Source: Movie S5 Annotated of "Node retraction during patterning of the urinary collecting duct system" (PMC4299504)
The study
The authors make time-lapse films of embryonic mouse kidneys growing in organ culture for several days, to follow how the branched epithelial tree of collecting ducts changes shape as it develops, and they compare two culture methods and a computer model of branching.

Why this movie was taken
It shows a kidney in conventional (Saxen) culture, at the surface of a large volume of medium; the other method is low-volume (Sebinger) culture. The kidney (E11.5 according to the matching figure) is from a Pax8Cre;YFP lox-stop mouse, in which both the developing collecting duct system and the nephrons fluoresce (YFP). It was grown on a transwell filter and imaged with a 4× objective every 20 min. The image is inverted, so fluorescence appears dark on white. Single panel; the printed clock runs from 5900 to 7820 min (zero is presumably the start of culture, but this is not stated). Scale bar 250 µm. The two red outlines were added by the authors to mark areas of interest.

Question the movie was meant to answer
How do the branches and branch points of the collecting duct tree behave over time in conventional culture, including inside the two outlined areas?

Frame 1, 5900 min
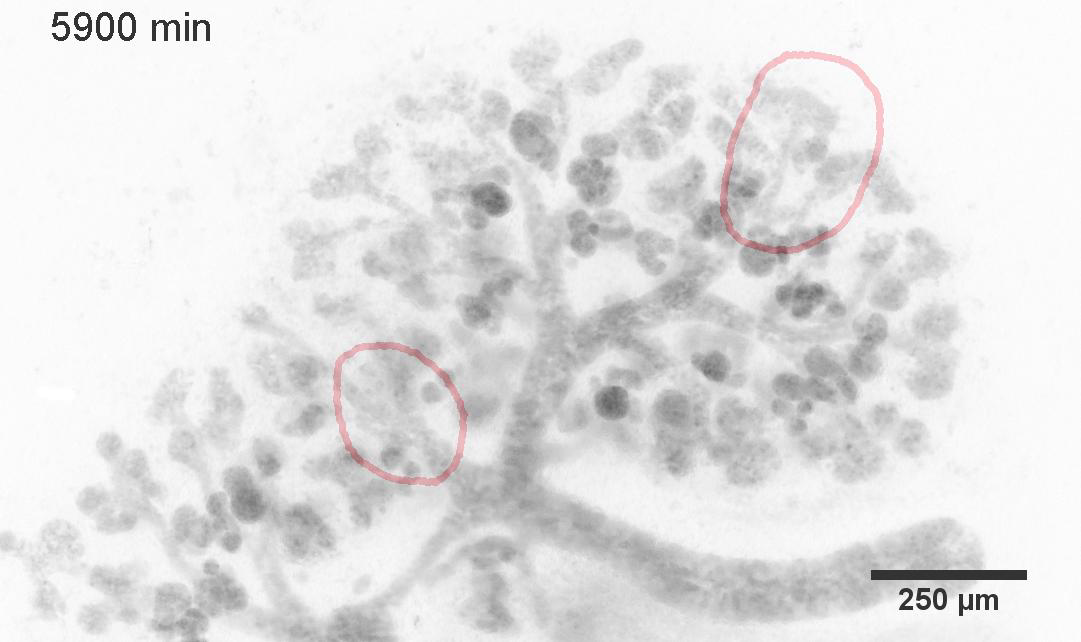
The collecting duct tree grows from the ureteric bud, whose epithelial tips divide repeatedly while unlabelled mesenchyme around them supplies growth signals, notably GDNF acting through Ret. In return, the tips and ducts send Wnt signals that prompt nearby mesenchyme to condense into epithelial vesicles, which elongate into nephrons and connect to the tree. Because Pax8Cre switches on YFP permanently, both lineages fluoresce, and signal strength probably reflects epithelial thickness and packing more than current Pax8 activity.

About four days into culture, if the clock starts at explantation, this kidney is already well branched. A stout tube, probably the ureter, joins a main trunk that splits into thick ducts and then into thinner, paler branches reaching the periphery. Rounded and lobed bodies crowd between and around these branches; most are probably nephrons at different stages, with the densest perhaps compact, folded tubules, though overlap makes some hard to separate from duct tips.

The film asks whether branch points stay fixed once made or shift as ducts lengthen, widen or remodel. One outlined area lies at the periphery, the other deeper, near the trunk; both hold faint ducts among nephron bodies. A single frame cannot yet show whether they are moving.

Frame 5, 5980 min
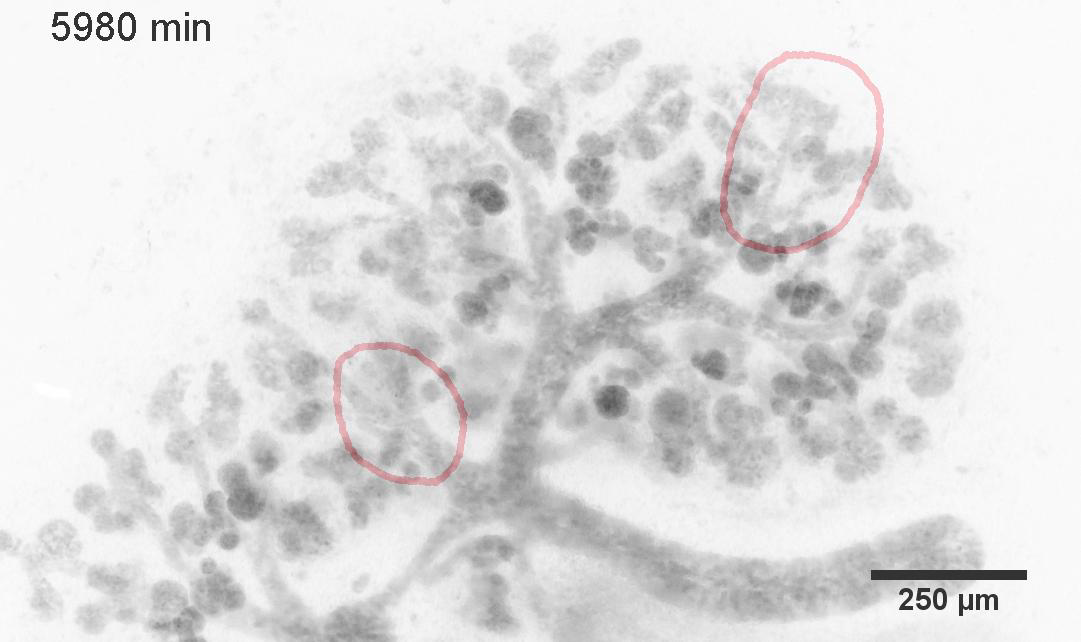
The collecting duct tree holds its architecture over these 80 minutes. The trunk, its forks into thick ducts and the presumed ureter keep their positions and calibre, and in both outlined areas the faint ducts stay connected much as before, with no branch point clearly migrating, merging or appearing. That fits the pace of the process: in cultured kidneys a round of tip branching takes many hours, and duct lengthening and widening depend on cell division and rearrangement that add up slowly.

The small changes are among the rounded bodies, probably nephrons. Near the upper trunk and in the lower left lobe, several shift by a fraction of their own width, and some lobes become slightly better defined. Growth and folding of young tubules could do this, but slight changes in focus or tissue settling could too. For now, the ducts behave as a stable scaffold on this timescale; slower remodelling remains possible.

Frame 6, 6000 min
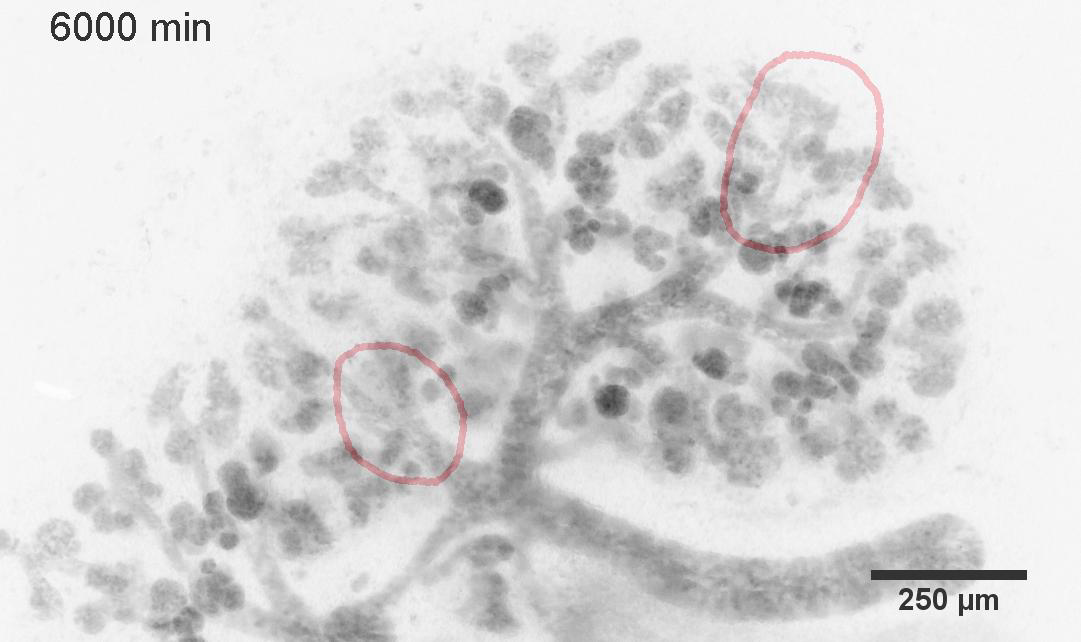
[clock 6000 min] The kidney does not visibly change in these 20 minutes. The trunk, its forks into thick ducts and the presumed ureter keep their positions and width. The nephron bodies beneath the main side branch hold their outlines and spacing, and the faint ducts in both outlined areas keep the same connections. The whole field, empty background included, is slightly darker, so the small difference in tone is not a change in YFP.

This interval is short compared with an epithelial cell cycle, which typically takes many hours, so little growth would be expected even if cells are dividing and rearranging in the duct walls. The stillness does argue against a rapid contraction or collapse reshaping the tree here. It cannot tell a fixed branch point from one that drifts slowly; that needs hours of accumulated movement, measured against neighbouring forks.

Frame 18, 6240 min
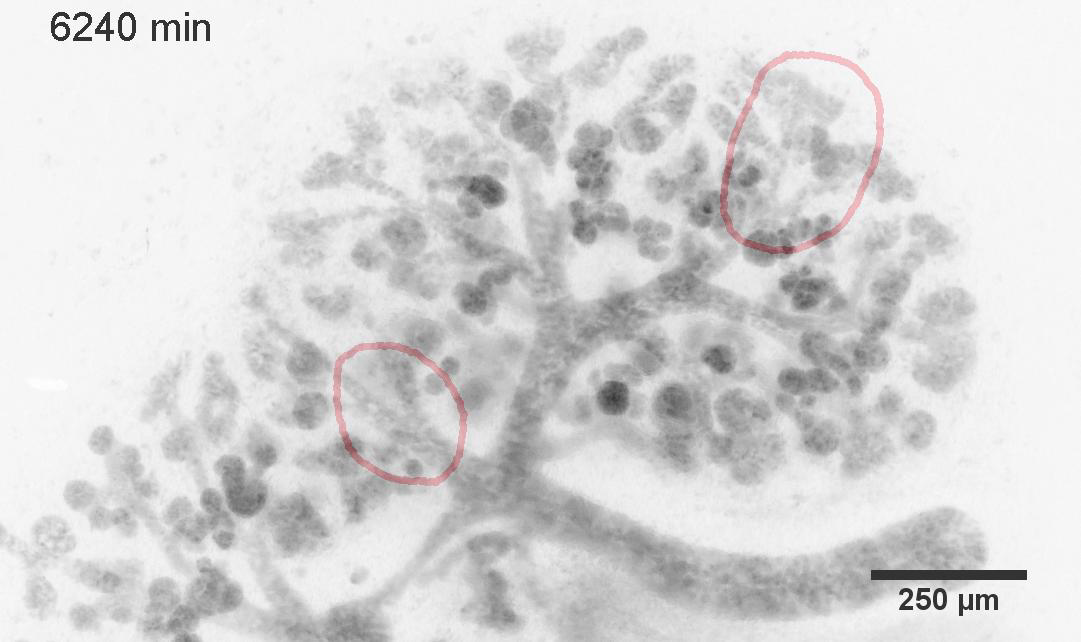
The kidney is expanding slowly at its rim while the core of its duct tree stays put. Over these four hours, bodies along the right margin and the faint branches and lobes on the left move outward by roughly 10–15 µm, whereas the trunk's main forks barely shift. Gradual growth of the peripheral ducts and nephrons probably drives this, though flattening of the organ on its filter could contribute.

The nephrons change more. Several bodies near the upper trunk and beneath the main side branch become rounder and better outlined, and an irregular mass beside the peripheral outlined area resolves into a curved form. This suggests epithelial tubules folding and maturing, although some of the sharpening could come from tissue moving into focus.

In both outlined areas, the faint ducts keep their recognisable connections while small nephron bodies shift beside them. No branch point clearly merges or disappears, so any remodelling there is still slower than this interval can show.

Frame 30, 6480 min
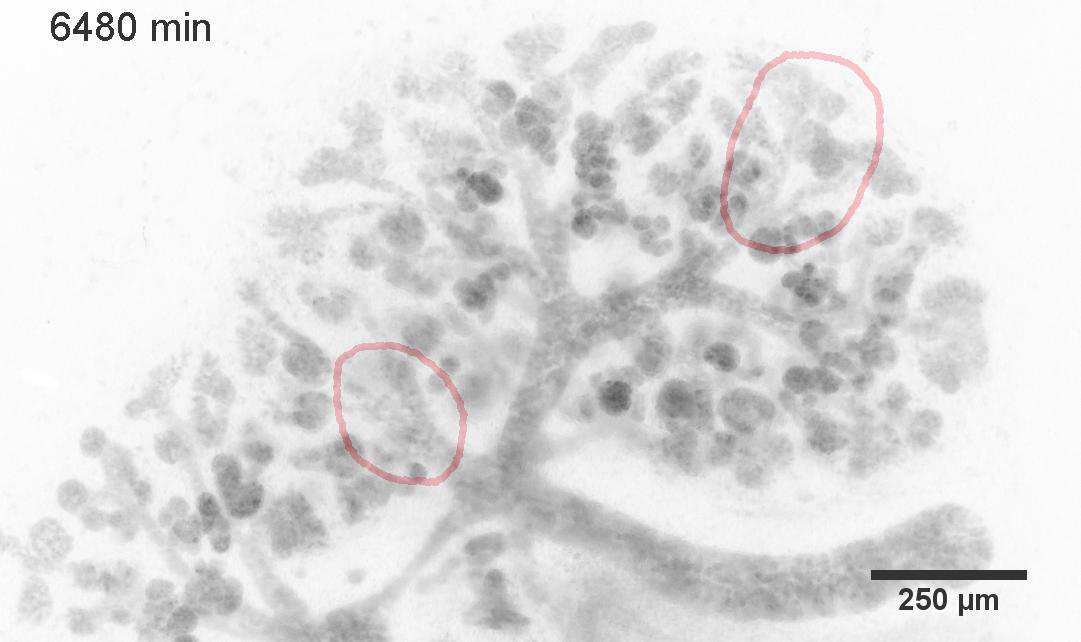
The upper trunk is thickening while the nephrons around it keep remodelling. Between its pale borders the trunk grows from about 40 to 48 µm wide over these four hours, while the trunk nearer the ureter keeps its width, so this is local and not a general spreading of the organ. More cells, a rearrangement of the duct wall or a wider lumen could each do it; YFP cannot say which.

Beside this stretch of trunk, a compact nephron mass resolves into several smaller rounded profiles, and a three-lobed body below it separates into distinct beads. Beneath the main side branch, a coarse lobed body becomes a smooth, well-outlined oval. These changes build gradually, as expected if tubules are lengthening and coiling. The oval might be a developing renal corpuscle, but YFP alone cannot say, and overlap could contribute.

The organ's edge keeps creeping outward by about 10–15 µm, in the lower left lobe and along the right margin, where pale lobes broaden. The fork between the two main ducts of the peripheral outline holds its place, and the ducts in the deeper outline are too patchy to follow.

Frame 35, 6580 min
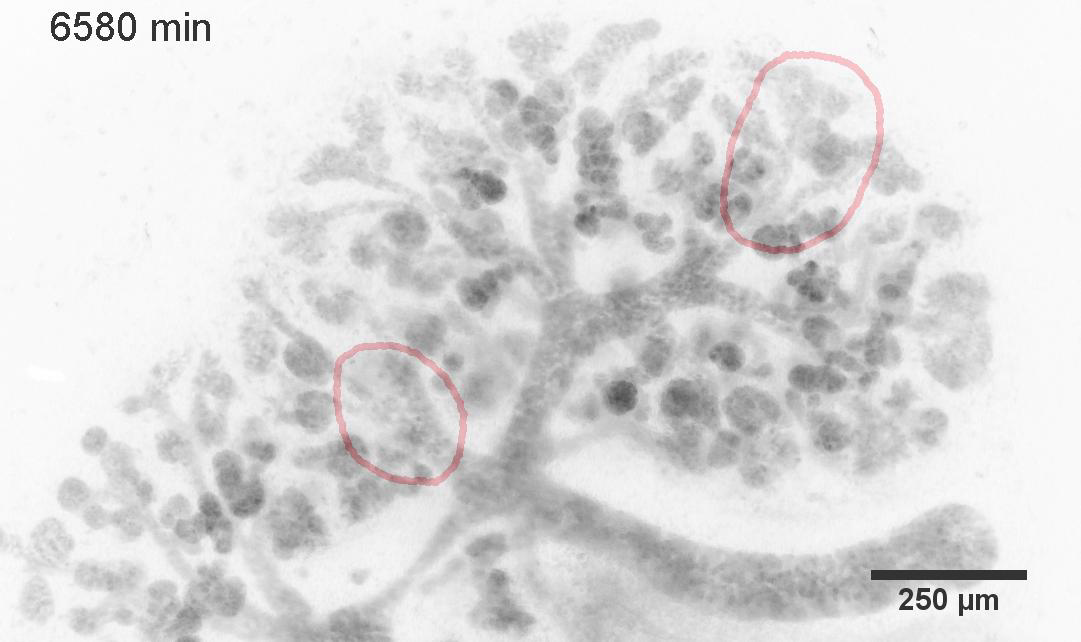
The kidney's duct tree keeps its layout over these 100 minutes, and the nephrons make only small adjustments around it. The right half of the organ, including the nephrons beneath the main side branch and the free end of the presumed ureter, slides gradually outward by under 10 µm, while the left bodies shift less. Because ducts and nephrons move together and a background mark also shifts, part of this is probably image or filter drift, so it cannot be read as growth alone.

Some nephrons change form slightly: beside the upper trunk, the separate beads of one small cluster look more joined, and a body at the inner edge of the peripheral outline becomes rounder and clearer. Coiling tubules could do this as loops overlap, but focus could too. The faint ducts in both outlines keep their connections, with no branch point clearly lost, merged or moved relative to its neighbours.

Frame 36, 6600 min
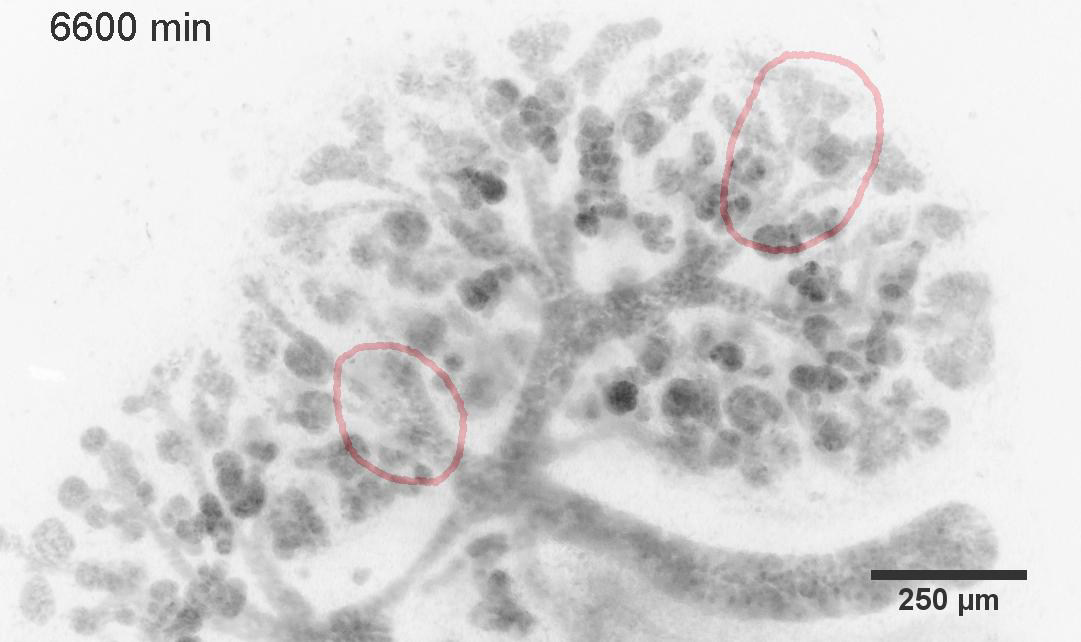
The kidney does not visibly change in these 20 minutes. The trunk, its forks into thick ducts and the presumed ureter keep their positions and width, and the nephrons beneath the main side branch keep their spacing and outlines to within a few micrometres. The faint ducts in both outlined areas hold the same connections.

The densest round nephron body beside the trunk looks darker and more finely grained, and the streaks in the deeper outlined area stand out more. The whole field, empty background included, darkens and gains about 10% contrast in the same step, so this is neither new YFP nor rapid compaction.

The nephron changes seen over earlier four-hour stretches are therefore slow and cumulative, which fits growth and folding of epithelium better than sudden contraction. The outward spread of the margin is too slow to detect in 20 minutes.

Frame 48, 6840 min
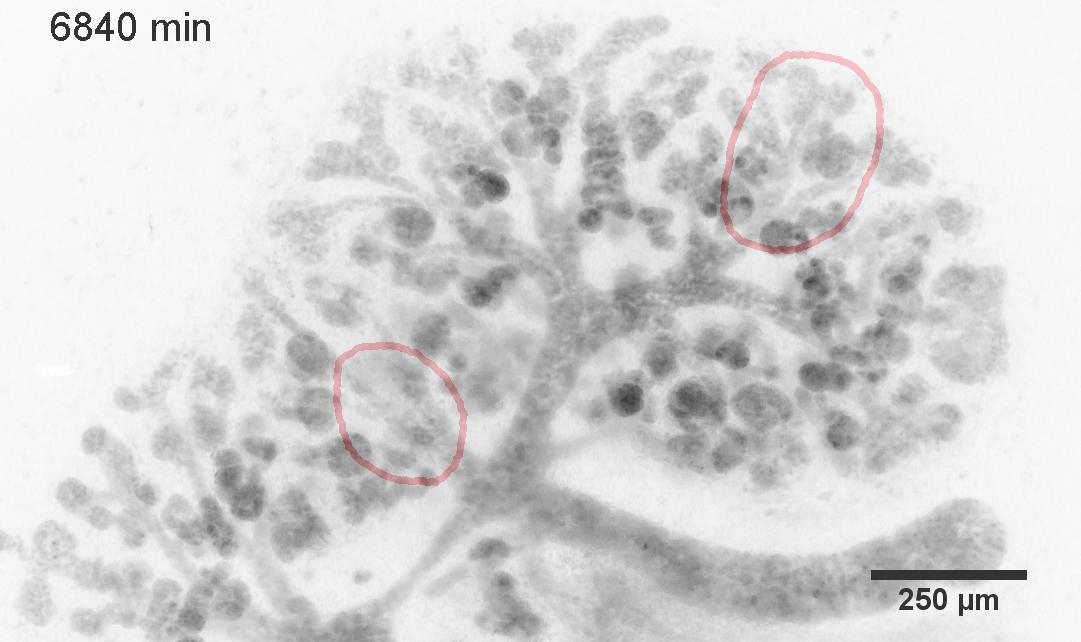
In the peripheral outline, the fork between the two main ducts is moving toward the trunk. The pale crotch between these daughter ducts reaches roughly 10 µm deeper over these four hours and narrows to a slit, while the nephron at the base of the outline moves outward by a similar distance. The daughters therefore now run side by side for longer, as they would if the branch point shifts back along its stalk; ducts sliding over one another in depth is the main alternative.

The large upper fork goes the other way, about 9 µm farther from the ureter junction, so the core is not anchored. It moves about as far as the nephrons close to the trunk (5–10 µm), while nephrons further out and the pale marginal lobe move about 15–20 µm. Displacement that grows with distance points to real expansion, from growth or flattening. The upper trunk also thickens slightly, to about 55 µm.

The nephrons keep remodelling gradually. The beaded column beside the upper trunk resolves into a ladder of stacked bands, probably neighbouring folds of one or more coiling tubules, and the twin body beneath the main side branch becomes more clearly two-lobed. In the deeper outline, small bodies shift beside ducts that are still patchy.

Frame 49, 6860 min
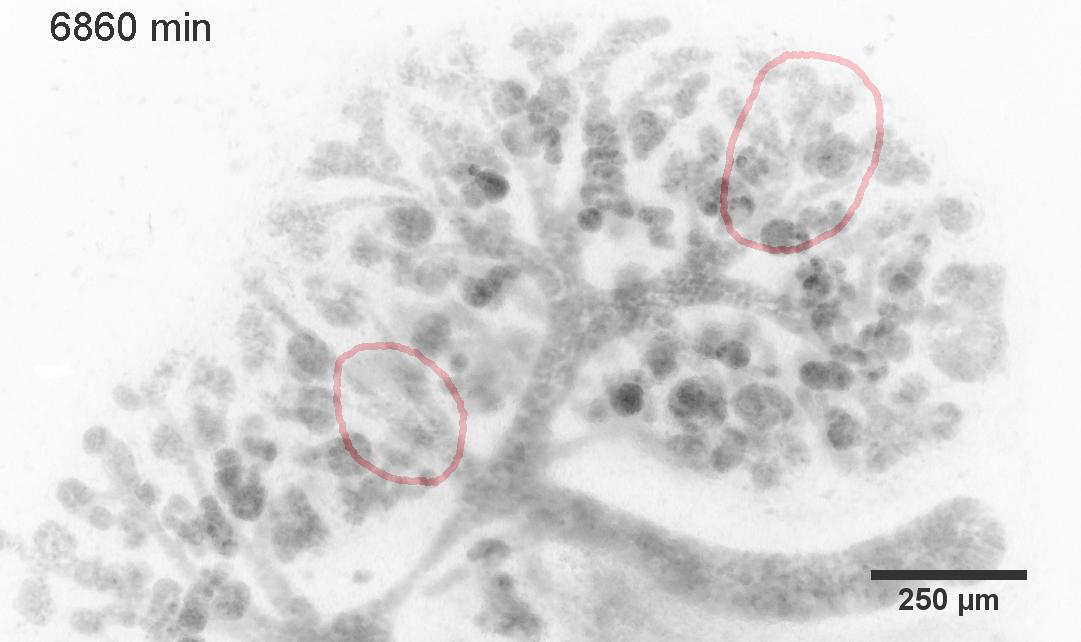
The kidney does not visibly change its architecture in these 20 minutes. The trunk, its forks and the presumed ureter keep their positions and width, and the nephrons beneath the main side branch, including the two-lobed body and the neighbouring oval, hold their outlines and spacing. The ladder of probable tubule folds beside the upper trunk also persists, so it is at least a stable arrangement from one frame to the next.

In the deeper outlined area, slanting streaks are a little easier to see, while the densest round nephron body becomes slightly paler without changing size. The whole field becomes paler and loses contrast in the same step, so the nephron's change is not a loss of YFP. Epithelium is unlikely to rearrange this quickly without moving its edges, so the streaks are weak evidence of remodelling until they last. The slow outward expansion and the shift of the peripheral fork are too small to detect over this interval.

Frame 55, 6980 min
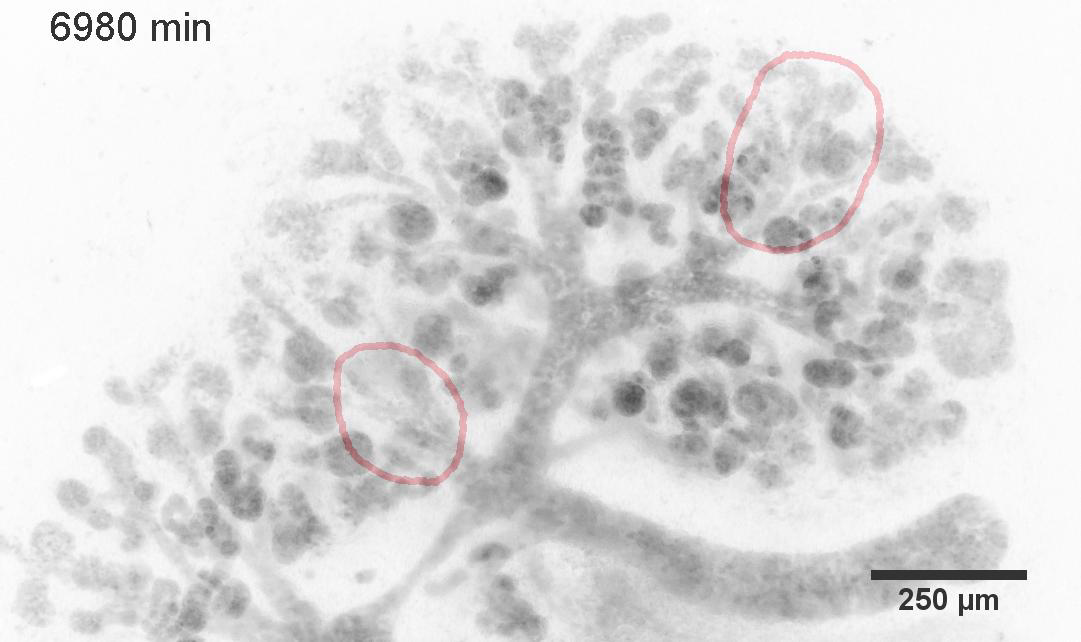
Branch points in both outlined areas now shift toward the trunk as the kidney expands around them. In the deeper outline, a pale gap opens between two slanting ducts and lengthens by roughly 10 µm along them toward the ureter junction. In the peripheral outline, the crotch between the two main daughter ducts creeps about 5 µm closer to its base, so the ducts run side by side over most of their inner length. Both moves are small, and overlap of ducts in depth remains possible, but together they are what branch points shifting inward would produce.

On the right, nephrons next to the trunk and the large upper fork move outward by about 5 µm, and the pale marginal lobe by about 10 µm. This graded movement continues the earlier expansion and fits slow growth or flattening.

The nephrons keep changing shape gradually. The ladder beside the upper trunk breaks up into more distinct beads, as coiling tubule folds might when they separate or tilt. The body at the base of the peripheral outline becomes rounder and better defined, and some bodies in the lower left lobe now show paler centres inside a darker rim. Those could be tubule loops or open lumens; YFP alone cannot tell.

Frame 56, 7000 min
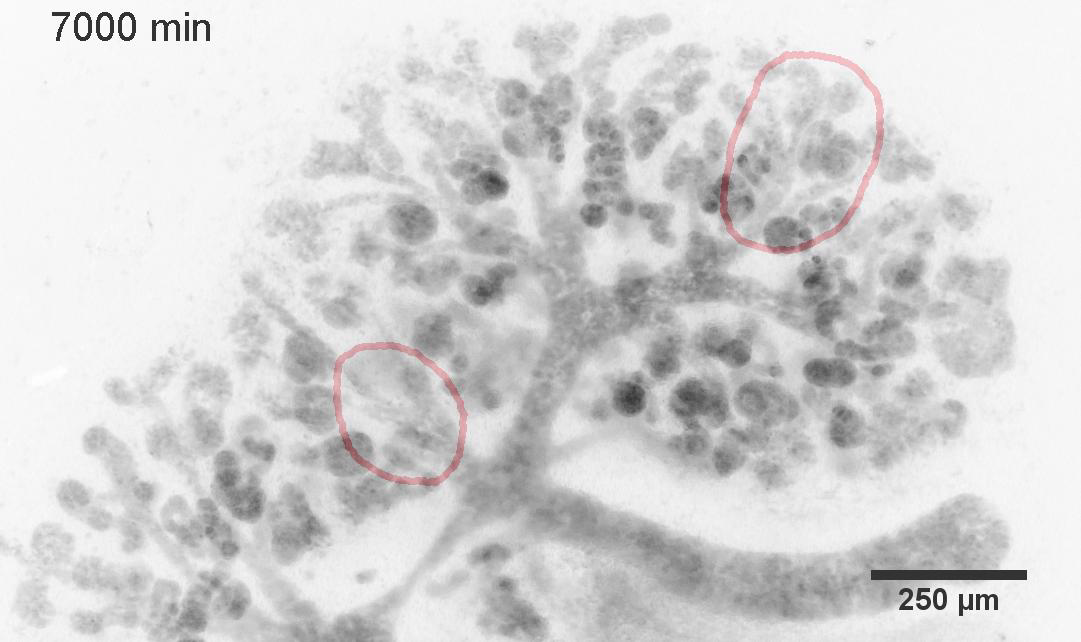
The kidney does not visibly change its architecture in these 20 minutes. The trunk, its forks and the presumed ureter keep their positions and width, and the nephrons beneath the main side branch keep their outlines and spacing. The oval body there still shows a rounded inner profile with a curved band wrapped around it. This internal pattern lasts across frames, so it is probably real tissue structure, such as a folded tubule or a developing renal corpuscle; YFP alone cannot separate these.

The beads beside the upper trunk also stay as they were, so their separation over the previous two hours was not a one-frame flicker, though a lasting focus change could still explain it. In the outlined areas, the faint ducts and streaks differ only slightly in clarity, and the background tone shifts too, so this is not evidence of remodelling. No branch point clearly moves, merges or disappears, and outward expansion at its earlier pace would be too small to detect here.

